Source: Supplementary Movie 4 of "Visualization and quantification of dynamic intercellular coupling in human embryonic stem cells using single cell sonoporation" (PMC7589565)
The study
The authors attach RGD-coated microbubbles to cultured human embryonic stem cells (line H9) and fire one short ultrasound pulse (about 8 µs, 0.4 MPa) to open a brief pore in the membrane of a bubble-bearing cell. They use this to load single cells and study coupling between cells in a colony.

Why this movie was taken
It supplies intensity-over-time data for a diffusion model used to estimate cell–cell permeability. Red is propidium iodide (PI), present in the medium at 100 µM; it does not cross intact membranes and fluoresces once bound to nucleic acids inside a cell, more strongly in the nucleus than in the cytoplasm. Dead cells can also be bright with PI, unrelated to the pulse. Single-panel widefield fluorescence, 20× objective, a small field of 101 × 74 pixels. No clock or scale bar is visible in the frames supplied; the frame interval, and where the pulse falls in the file, are not stated.

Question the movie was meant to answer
In which cells does PI signal appear, and how does its intensity change over time in each?

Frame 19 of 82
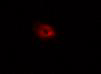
Human embryonic stem cells grow as tightly packed colonies, and in other work their neighbours share small molecules through gap junctions; H9 and other lines express connexin 43 and connexin 45 (PMC3699729). Each cell's intact plasma membrane keeps out propidium iodide (PI), so the dye in the medium stays almost dark until a membrane is breached and it binds RNA in the cytoplasm or DNA in the nucleus. Here a microbubble tethered to integrins by RGD opens a brief pore. PI then enters until the membrane reseals, and because PI is taken to pass gap junctions in this study, its later appearance in neighbours would report coupling.

PI entry has just begun. No signal was present in any earlier frame, which excludes a cell that was already dead and stained, and surrounding cells remain dark. The signal forms an uneven ring, strongest on one side of a dim centre. The wider view of this colony (Supplementary Movie 2) shows a small round shadow at the same place before the pulse, so the dim centre is almost certainly the bubble's optical shadow rather than an unfilled nucleus. The ring is therefore probably dye entering under and around the bubble, most of it on one side. In that view many separate spots in the culture light up in the same frame, so one pulse opened several bubble-bearing cells.

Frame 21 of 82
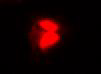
The porated site is now loading with PI rapidly, as expected of a fresh opening. The biggest jump comes first, then the strong signal keeps spreading outward. The signal is clipped at maximum brightness here, but in the less clipped wider view (Supplementary Movie 2) the upper lobe gains at least as much in this frame as in the one before, so entry has not yet slowed.

PI now fills two lobes joined on the side where it was strongest earlier, as expected if dye spreads from an entry site there and binds RNA and DNA. The lobes lie on opposite sides of the earlier dim centre, and that spot itself has brightened since the previous frame. The bubble therefore no longer shades it fully and has probably been destroyed or displaced. A notch still separates the lobes on one side, and could be a cell border or the space between two nuclei.

The lobes may be parts of one cell or two cells loaded together. Dim signal beside them, across a fairly sharp edge, could be thin cytoplasm, a neighbour receiving PI through gap junctions, or out-of-focus glare, so coupling is not yet established.

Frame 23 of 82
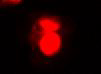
PI is now filling the lower lobe from the junction side to its far end, and the lobe has rounded into a smooth, uniformly bright oval. It is probably a nucleus: DNA captures the dye as it arrives, so a bright front crosses it and stops at the nuclear envelope. The upper lobe barely grows. In the less clipped wider view (Supplementary Movie 2) its gain falls abruptly after frame 21, to a small fraction of the earlier rate, while the lower lobe is still climbing. Entry into the upper lobe has therefore nearly stopped, as expected if its pore is resealing or its supply is spent. The notch on one side of the junction, next to the former bubble shadow, has filled with dye, while a cleft remains on the opposite side.

A separate cell at the edge of the field, undetectable at frame 20 and faint at 21, also brightens steadily. Dark territory separates it from the first cell. The wider view explains its dye: a second bubble-shadowed site just outside this field lit up at frame 19, and a stained process ran from it to this nucleus by frame 20. The edge cell was thus loaded by the same pulse from its own side, not through the first cell. The dim signal beside the first cell changes little, so coupling remains undemonstrated.

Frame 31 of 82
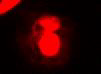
The nucleus at the edge of the field is now the one loading fastest. PI brightens one side of it first, then sweeps across as a saturated front with a smooth, curved border, as if dye were binding DNA up to a nuclear envelope. The first cell stays in place, so stage drift does not explain this. The side that fills first faces the second loaded site outside the field, which fits supply from there rather than across the dark space from the first cell.

In the first cell, the lower lobe completes its oval and then holds its outline, consistent with a nucleus filled to its boundary; clipping hides any further accumulation. The upper lobe rounds and its gain becomes very slow. In the less clipped wider view (Supplementary Movie 2) it resolves into a second oval nucleus with brighter internal spots, probably RNA-rich nucleoli, so the persistent cleft is a gap between two nuclei. A dim rim beside it encloses a dark pocket, perhaps a vacuole surrounded by thin cytoplasm.

A faint halo broadens around this cell. Part of it is thin cytoplasm, and it becomes patchy on both flanks of the lower lobe while open areas stay dark. That pattern suggests dye beginning to reach neighbours, though glare still contributes. A fainter rise also begins between the first cell and the edge cell.

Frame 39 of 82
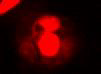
PI is now accumulating in two dim, patchy regions flanking the lower lobe, probably the nuclei of neighbouring cells receiving dye through gap junctions. Both brighten gradually and together while the lobe's outline stays fixed. The left one is becoming a rounded body, separated from the lobe by a darker strip. That shape argues against the halo being only glare, which should fade smoothly outward from the source. The delayed, slow rise suits transfer through narrow channels followed by capture on DNA. No bubble shadow marked either flank before the pulse, unlike the loaded site, which also favours transfer, although small leaks in the neighbours' own membranes could look similar.

Between the loaded pair and the edge cell, a third and much fainter region rises at well under half the flanking rate. It could be drawing on either loaded site.

In the first cell, the bridge between the two loaded nuclei thins and dims while cytoplasm elsewhere in the cell holds or still gains a little signal. The change is therefore local to the former entry site. Probably little new dye is entering there and dye held near it is spreading into the rest of the cell. Two nuclei are clearly divided, whether in two cells or one.

The edge cell's front has stopped advancing, consistent with a filled nucleus; clipping prevents any test of resealing.

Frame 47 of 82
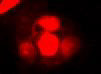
The two flanking neighbours keep capturing PI, and their nuclei now stand out clearly. Both brighten steadily and in parallel, so each is probably supplied directly by the loaded pair rather than one through the other. The left nucleus gains a definite round border with a brighter spot that stays in place, perhaps an RNA-rich nucleolus. The right one brightens almost as fast but fades gradually outward, possibly because it lies at another depth.

Glare can now be ruled out as the main source, because the neighbours gain separate, shaped peaks of signal while the central lobes do not expand. The bridge between the loaded nuclei narrows further and the lower nucleus's bright area shrinks by about 5%. Cytoplasm elsewhere in the loaded cell holds its level, so this is local loss near the entry site, perhaps by spread of loosely held PI, rather than drainage of the whole cell. Gap-junction transfer fits best, though slow leaks in both neighbours remain possible.

The third cell, between the loaded pair and the edge cell, has risen by nearly half since frame 39 and is now a recognisable dim body, still gaining at only about a quarter to a third of the flanking rate. Uptake beyond the flanks is therefore real but very unequal. The edge cell is unchanged.

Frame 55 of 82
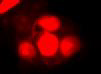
The two flanking neighbours are still accumulating PI, with no obvious slowing. The right nucleus rises steadily from dim to near saturation in its core, and the left keeps pace. Its brighter spot appears to merge into a bright interior, but in the less clipped wider view (Supplementary Movie 2) the spot remains distinct, so that merging is only clipping. Their nuclei are probably acting as sinks: DNA captures each arriving molecule, keeping free PI low there and so sustaining the inward flow. The left nucleus is brightest away from the loaded pair, which fits binding inside the nucleus better than glare.

Such sustained filling needs a lasting supply. The loaded cell's unclipped cytoplasm keeps a steady signal while the neighbours fill, so it probably still holds a reserve of PI that exchanges on and off RNA, possibly topped up through a pore that has not fully resealed. Leaks in the neighbours themselves remain an alternative. The lower nucleus's outline and the narrow bridge are now nearly stable.

The third cell, between the loaded pair and the edge cell, continues its slow climb, and faint spots begin to show inside it. Gap-junction transfer remains plausible but unproven. The edge cell is unchanged.

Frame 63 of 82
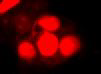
The two flanking neighbours now hold enough PI to saturate most of their nuclear signal here. The left one fills into a smooth oval, its internal spot lost to clipping, while saturation in the right one spreads from its core toward the side away from the loaded pair. In the less clipped wider view (Supplementary Movie 2) the left nucleus is beginning to slow while the right keeps its earlier rate. Neither has reached a plateau, so their DNA is still capturing dye. The slowing could mean its binding sites are filling or the gradient from the loaded cell is falling. The narrow gap beside the right nucleus brightens too, though overlapping blur from two bright nuclei could explain this without marking a junction.

The third, much dimmer cell body between the first cell and the edge cell keeps gaining PI at a near-constant rate, about a third of the flanking rate, and its two faint spots, which may be nucleoli, become clearer. Its slowness fits weaker coupling or a more indirect route, and its dye could come from either loaded site or a small leak of its own. Uptake therefore extends beyond the flanking pair, but very unequally. The loaded lobes and edge cell show no clear change.

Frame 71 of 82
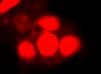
The flanking neighbours are still capturing PI, most visibly the right one, whose nucleus now fills almost to its outer edge. Saturation advances gradually into the side farthest from the loaded pair, leaving a smooth oval. This suggests that DNA there is still binding incoming dye. The clearer border means the earlier outward fade need not have reflected a different depth, although clipping also sharpens edges. The left nucleus barely changes in outline, but in the less clipped wider view (Supplementary Movie 2) it still brightens, at about half its peak rate, and the right nucleus has started to slow as well. Both are therefore approaching a plateau without having reached one.

The third cell, between the loaded pair and the edge cell, keeps brightening without any slowing, and a faint spot beyond it strengthens by about a third. PI is therefore still reaching the less loaded cells, probably through weaker or indirect coupling, though small leaks remain possible. That these cells do not slow while the flanking nuclei do suggests the flanks are approaching their own limit, rather than that dye has run out everywhere. The rim around the dark pocket only flickers. The loaded lobes and edge cell otherwise hold their outlines.

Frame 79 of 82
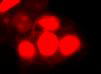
The flanking neighbours are slowing, but the less loaded cells are not. The right neighbour's saturated area gains only a thin margin on its outer side, so its DNA is probably near the nuclear boundary everywhere. In the less clipped wider view (Supplementary Movie 2) the left nucleus gains at about a third of its peak rate and the right at about two-thirds, so neither is at equilibrium. The gap beside the first cell also brightens slightly, which overlapping blur could explain.

The third cell, between the loaded pair and the edge cell, gains PI as fast as at any time before, up about a fifth since frame 71. Its two internal spots stand out more clearly, consistent with RNA-rich nucleoli. It remains far dimmer than the flanking pair because its supply is slower, not because it has filled, whether through weaker coupling, an indirect path or a small leak. A nucleus like this, with nearly all its sites still free, should keep taking up dye for as long as dye reaches it. The fainter spots beyond it also continue to rise.

The rim around the dark pocket, the lower loaded lobe and the edge cell hold steady.

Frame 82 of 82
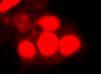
The third cell, between the loaded pair and the edge cell, is still filling when the movie ends. It is the most informative cell because its PI signal is not clipped: it brightens in each of the last three frames, by about 8% in all, at least as fast as before, and its two internal spots rise with it. Its DNA is therefore far from full and dye is still reaching it. The flanking nuclei keep their saturated outlines here, but in the less clipped wider view (Supplementary Movie 2) they also gain slightly, the right more than the left. The system ends during uptake, not at equilibrium. The lower loaded lobe and edge cell keep their outlines, and saturation would hide further binding. The rim around the dark pocket is unchanged.

The movie ends with PI graded across the cells: the loaded pair of nuclei and the edge cell filled early, the flanking neighbours followed gradually and slowed, and the third cell lags far behind at a steady rate. That order fits dye passing through unequal gap-junction coupling and being trapped on nucleic acids. Without a coupling blocker or a membrane-integrity check, separate small leaks remain possible. The two lobes are two nuclei, but whether they belong to one cell or two is unresolved.

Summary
The movie fits this model: an intact membrane excludes PI, a breached cell admits it, and nucleic acids trap it, so nuclei become sinks. Dye reaching intact neighbours would have to pass through gap junctions. The frame interval is not given, so times are frame numbers. Supplementary Movie 2 shows the same event in a wider, less clipped view and is used where this copy saturates.

No PI was present through frame 18. At frame 19 it appeared as a ring around the bubble's shadow. By frames 21–23 it filled two joined lobes, which are two nuclei on either side of the bubble site; entry into the upper one nearly stopped after about frame 22. An edge cell loaded between frames 21 and 31, from a second bubble site outside the field opened by the same pulse. The bridge between the lobes thinned by frame 47. Two flanking neighbours began rising at about frames 23–27, had distinct nuclei by 47, were largely saturated here by 63–71, and slowed without reaching a plateau. A third cell, between the lobes and edge cell, rose steadily from about frame 25 and was still rising at 82. Gap-junction transfer from the loaded cell fits the flanking cells best, although small leaks could mimic it.

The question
Mostly answered. PI appears in the two-lobed loaded cell or cell pair (19–23, fast), the edge cell (21–31, fast, partly out of view), two flanking neighbours (from about 23–27, fastest around 39–63, then slowing) and a third, dim cell (about 25–82, near-linear, roughly a quarter to a third of the flanking peak rate). Fainter rising spots beyond it cannot be firmly assigned to cells. The order and relative speed of loading are clear.

Full curves are not recoverable from this copy: the lobes and edge cell clip early and the flanking nuclei by about frame 63. The wider view leaves the upper lobe, most of the flanking nuclei and the third cell unclipped, but the lower lobe still saturates. Neither movie alone proves the route, shows resealing directly, or settles whether the two loaded nuclei belong to one cell or two.

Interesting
1. Two nuclei load almost together from one bubble site, but unequally: the upper one levels off at little more than half the brightness at which the lower one clips. They could be adjacent cells both opened by the bubble, sister cells still joined, or one binucleate cell; the inequality slightly favours separate cells, though depth or DNA content could differ. Confidence is low. Membrane and DNA labels, with midbody staining, would distinguish these.

2. Uptake is very unequal: at frame 82 the third cell holds at most about two-fifths of the flanking nuclei's signal, yet it shows no slowing while they do. The difference is clear, but its cause is not. Junction number, contact area, path length, leaks or supply from the edge cell could each contribute. Connexin 43 staining of the same cells, a coupling blocker and a membrane-impermeant dye too large for gap junctions would test this.

3. The edge nucleus fills after the first cell despite dark space between them. In the wider view a bubble-shadowed site outside the field lights up at frame 19, a stained process reaches this nucleus by frame 20, and its near side fills first. Confidence is high that it loaded separately by the same pulse. Its neighbours outside the field then fill slowly too, so this is a second coupling experiment that may share the third cell. Whether the process and nucleus are one cell needs a membrane label.

